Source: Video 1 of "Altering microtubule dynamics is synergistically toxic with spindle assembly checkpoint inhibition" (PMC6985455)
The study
The authors screen small molecules on human RPE1 cells (a near-diploid, non-cancer line derived from retinal epithelium) that are either stably aneuploid or made chromosomally unstable by weakening the spindle assembly checkpoint. They then ask how one of the compounds, the Src kinase inhibitor SKI606 (bosutinib), acts on cells, including on their microtubules.

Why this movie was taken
It is the RPE1 recording without SKI606, to be compared with a matching recording of treated RPE1 cells and with pairs from other cell lines. The cell expresses EB3-GFP, which labels the plus-end tips of microtubules and so can be used to follow their growth. The measurements it belongs to are of microtubule plus-end growth in mitosis, 20 microtubules per cell in 20 cells per condition. Single panel, one fluorescence channel shown in grey. Each frame is a maximum projection of a z-stack; individual z-planes were used for the measurements. The file has 16 frames; frame interval and scale are not given.

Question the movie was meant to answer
How do EB3-GFP-labelled microtubule tips move, and how fast, in an RPE1 cell not given the inhibitor?

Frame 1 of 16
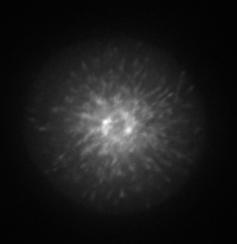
This RPE1 cell is in mitosis, rounded up and filled with a radial microtubule array, which EB3-GFP reveals mainly by its growing ends. EB3 recognises the freshly added, GTP-like tubulin lattice at a plus end and leaves as the lattice matures, so each growing microtubule carries a short comet, while a pausing or shrinking one loses it. Normally centrosomes nucleate microtubules with minus ends held near the pole and plus ends exploring outward, letting them capture kinetochores and contact the cortex. The movie will probe how fast those tips advance without SKI606, the baseline for judging whether the inhibitor alters microtubule assembly.

Here short streaks point outward in every direction, nearly to the cell edge, as expected if most plus ends grow away from the centre. Two bright foci lie close together at the middle, joined by a ring of signal around a dimmer core; they are probably the two centrosomes, where EB3 signal is dense because many young microtubules start there. Their closeness, about 13% of the cell's diameter, and the single aster-like array suggest a monopolar spindle. Inhibiting the pole-separating motor Eg5 produces such single asters in RPE1 cells (PMC9393730), but nothing here says whether an Eg5 inhibitor was used. Early prometaphase or a bipolar spindle seen end-on remain possible, since the projection hides depth and chromosomes are unlabelled.

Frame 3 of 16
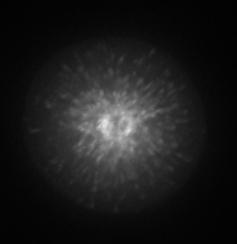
Plus ends are growing outward from the central array toward the cortex, as the polarity predicted. The clearest case is an isolated EB3 comet near the cell margin: it advances along its own axis by a similar step in each interval, about 4% of the cell's diameter in total, and keeps its comet, so tubulin is still being added at that tip. Many inner comets cannot be matched confidently between frames, because new ends emerge as others move on or stop growing. If this tip grows at speeds typical of mitotic human cells, frames are probably only a couple of seconds apart.

The two central foci keep nearly the same separation, which fits centrosomes that are not moving apart on this timescale. Around them, the single ring gives way to two lobes, one looped around a dim core. This probably reflects rapid turnover of growing ends overlapping in the projection, rather than spindle reorganisation. A monopolar spindle remains unproven.

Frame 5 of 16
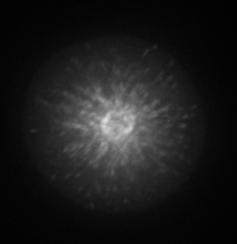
Plus ends keep growing toward the cortex, but some now slow or stop near it. The clearest case is the comet followed since frame 1: having advanced steadily until frame 3, it barely moves forward by frame 5, though it is still about 10% short of the apparent rim, and it draws in from a streak to a compact spot. That is what a stalled tip should do, as the older lattice matures and releases EB3 while little new tubulin is added. At the opposite margin, two EB3 comets advance on neighbouring, not quite aligned tracks: the inner one by about 3% of the cell's diameter per frame, the outer one by roughly half that, so the gap closes. Contact with the cortex could slow these tips, although a tip curving down the rounded cell surface would also seem slow in this projection. Edge comets may therefore underestimate growth rate.

At the centre, the two lobes have merged back into a ring of similar overall width, supporting turnover of growing ends over spindle reorganisation. The foci have broadened into arcs, so their identity as centrosomes is less certain.

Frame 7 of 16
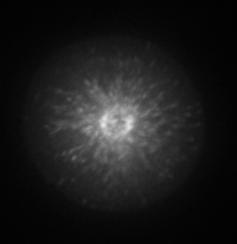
Microtubules stop growing near the cortex while others advance outward behind them. The leading comet of the near-cortical pair stays in place and then disappears, while its follower reaches a similar distance from the centre, slows and dims. The stalled comet on the opposite side also vanishes. EB3 loss fits growth ending in pause or catastrophe, though EB3 cannot tell which because shrinking microtubules are unmarked, and a tip bending out of the imaged depth would look similar. The follower ends up beside the leader rather than behind it, so they are two microtubules, each losing its growing end on its own.

Further in, two neighbouring comets advance together at about 2–2.5% of the cell's diameter per frame, keeping their spacing and EB3. They probably give a better growth baseline than tips at the edge.

The central ring persists, with two stronger foci again facing each other at unchanged separation. Their recurrence modestly supports unseparated centrosomes, but an end-on spindle remains possible.

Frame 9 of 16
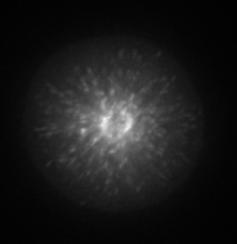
Plus ends can keep growing at a steady pace until they are very close to the cortex, so nearness to the edge alone does not slow them. Among three neighbouring EB3 comets approaching one margin, the easiest to follow advances about 3% of the cell's diameter per frame in both intervals, reaching roughly 90% of the way from centre to rim, and its two neighbours move outward with it. By contrast, a faint comet at the rim itself, on the opposite side, barely moves and dims. Slowing is therefore probably confined to the last stretch, where a tip meets the cortex or curves down with it. My frame 7 preference for inner comets as the better baseline was too broad: comets short of the rim are also usable.

The central ring now looks more like two facing arcs, yet their separation has not changed. That again fits turnover of growing ends around stationary poles, without settling whether the spindle is monopolar.

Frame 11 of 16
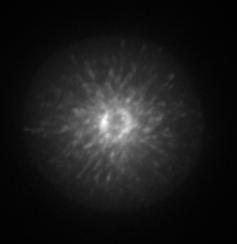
Plus ends differ in how they end their run at the cortex. On the left-hand flank of the array, one fine EB3 comet advances about 2.5–3% of the cell's diameter per frame in both intervals and reaches the rim still marked, so tubulin was probably being added all the way there. Another tip on a neighbouring margin keeps a similar pace to about 90% of the radius. By contrast, the comet that had moved at a steady pace until frame 9 now decelerates over the last stretch, covering about 2% and then less than 1% of the diameter, and fades close to the rim. Slowing before the rim is therefore the fate of some microtubules and not others; the difference may reflect the angle at which each meets the cortex, or chance pausing or catastrophe.

The central array keeps supplying new growth: a streak joined to the ring at first moves outward and stands clear of it by the end. One central focus now outshines the arc opposite, but their separation is unchanged, so there is still no sign of poles moving apart, and end-on bipolarity is not excluded.

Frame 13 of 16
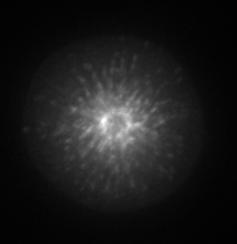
Plus ends grow steadily through the outer cytoplasm and stall at the rim. Two neighbouring EB3 comets on one flank travel outward side by side at about 2–3.5% of the cell's diameter per frame, reaching roughly 90% of the radius. A third tip takes a similar step to about 95%, then barely moves and dims. The fine comet that reached the rim in frame 11 has also stopped, drawing in from a streak to a compact spot while keeping most of its brightness. It did not slow on approach but did stall on arrival, and the tip holds EB3 for at least two frames after its advance ends. Loss of the tail fits lattice maturation outpacing new growth; the EB3 that remains could mean slow addition against the cortex, or continued growth bent along it in depth, where the projection would hide the movement.

New growth continues at the centre, where a streak extends outward from the arc opposite the brighter focus and others fan out beside that focus. The spacing across the ring is little changed, so growing ends turn over around stable, still unidentified poles.

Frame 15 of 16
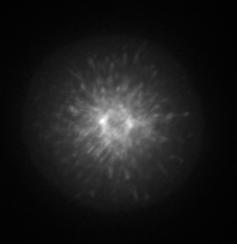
Microtubules growing toward the cortex keep a fairly even pace, and one stalled end now completes the loss of its growing tip. The spot left at the rim in frame 13 hardly moves, fades and is gone, as expected if EB3 leaves a tip that has stopped adding tubulin, though pause and shrinkage still look alike. Another rim spot, at about 95% of the radius, also stays put and dims. By contrast, an EB3 comet on the lower flank advances about 3–4% of the cell's diameter per frame to nearly 90% of the radius. Toward the right margin, a tip takes similar steps but ends in a hooked trace, perhaps a microtubule bending near the cortex, or two comets overlapping.

At the centre, a streak separates from the right-hand focus, then merges into the surrounding signal. Both foci are compact again at unchanged separation, which strengthens the reading of two stable, closely spaced centrosomes and makes an end-on bipolar spindle somewhat less likely, without excluding it.

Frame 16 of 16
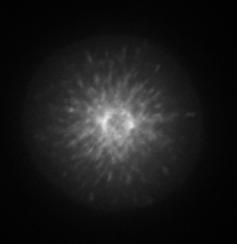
Microtubules in this untreated cell keep growing outward at the same pace to the end of the movie. Along the ray toward the right margin, two EB3 comets in single file each advance about 2–3% of the cell's diameter; the leader reaches nearly 90% of the radius still marked, while the follower thins to a faint streak. Comets on the upper flanks advance 3–4%. The hooked trace is gone, so whether it was a bent tip or an overlap stays open.

About halfway out on the left, a bright spot creeps outward by only about 0.5% of the diameter per frame, as it has since frame 12. A tip that had simply stopped should have lost EB3 by now, as the stalled one at the rim did by frame 15. A microtubule growing steeply along the optical axis is therefore more likely than a pause, though successive tips could also overlap there; the single planes would tell.

The left focus has spread into an arc while the right stays fairly compact, at similar spacing, so frame 15 leaned too much on compactness. The constant spacing still supports stable poles, but not monopolarity. Averaged over the tips that can be matched between frames inside the outer tenth of the radius, the baseline is about 2% of the cell's diameter per frame, with the clearest single comets at 2–4%. It cannot become a speed without interval and scale.

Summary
This mitotic RPE1 cell maintains a radial microtubule array whose plus ends grow outward from the centre. EB3-GFP binds the newly added lattice at growing tips, so comets report growth, while pausing or shrinking ends go dark. From frame 1 streaks point outward almost to the cortex. Matching tips between successive frames across the movie gives an average outward step of about 2% of the cell's diameter per frame, much the same from the inner array to 90% of the radius; the clearest single comets advance 2–4%. In the outermost tenth of the radius the average step falls to about 0.7%. Several tips stall and lose EB3 there or just short of it (frames 3–7 and 9–15). One fine comet reached the rim at full pace by frame 11, stood there as a compact spot that was still bright in frame 13, and had nearly vanished by frame 15. New streaks leave the centre (frames 11 and 13), so the array persists while its growing ends turn over. Two central foci or arcs, probably centrosomes, stay about 12–15% of the diameter apart, with no clear separation. The elapsed time is unknown.

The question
The movie answers this partly. It shows clearly how tips move: outward along roughly radial paths, fairly steadily, with stalling and EB3 loss common near the cortex. Frames 3, 9, 11, 13 and 16 show advance best; frames 5–7 and 13–15 show stalling. It does not give a speed, because interval and scale are missing. If the cell is 15–20 µm across and tips grow at 10–20 µm/min, close to the range seen in dividing pig epithelial cells (100–320 nm/s compared across stages, PMC13322201), frames would be roughly 1–2.5 s apart, but that assumes the answer. Projection also shortens tilted paths. One cell cannot show whether SKI606 changes growth.

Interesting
First, some tips run to the rim at full pace and then stall, while others slow earlier. Contact angle or cortical factors might decide this. I am fairly sure of the slowing near the rim, which also appears in the untreated HT29 and SW620 companion recordings, but not of its cause, since a tip curving down the cell surface would look similar. Three-dimensional tracking with tubulin and membrane markers would separate pause, shrinkage and bending.

Second, the two foci stay close within one aster-like array, suggesting a monopolar spindle. This cell alone could be a bipolar spindle seen end-on, but the SKI606-treated RPE1 cell and the untreated HCT116, HT29 and SW620 cells all show a single aster with one compact or closely paired centre too. So many end-on views by chance are unlikely, so the single asters were probably imposed for the measurement. Eg5 inhibition has that effect in RPE1 cells (PMC9393730), though its use here is a guess. Centrosome and chromosome markers, viewed in the z-stack, would decide.

Third, a bright spot halfway out on the left creeps outward by only about 0.5% of the diameter per frame from frame 12 to frame 16 without losing EB3. The stalled rim tip lost its EB3 within about three or four frames of stopping, so steep growth along the optical axis is likelier than a pause, but successive tips overlapping could look the same. Confidence is low; the single z-planes would test it.

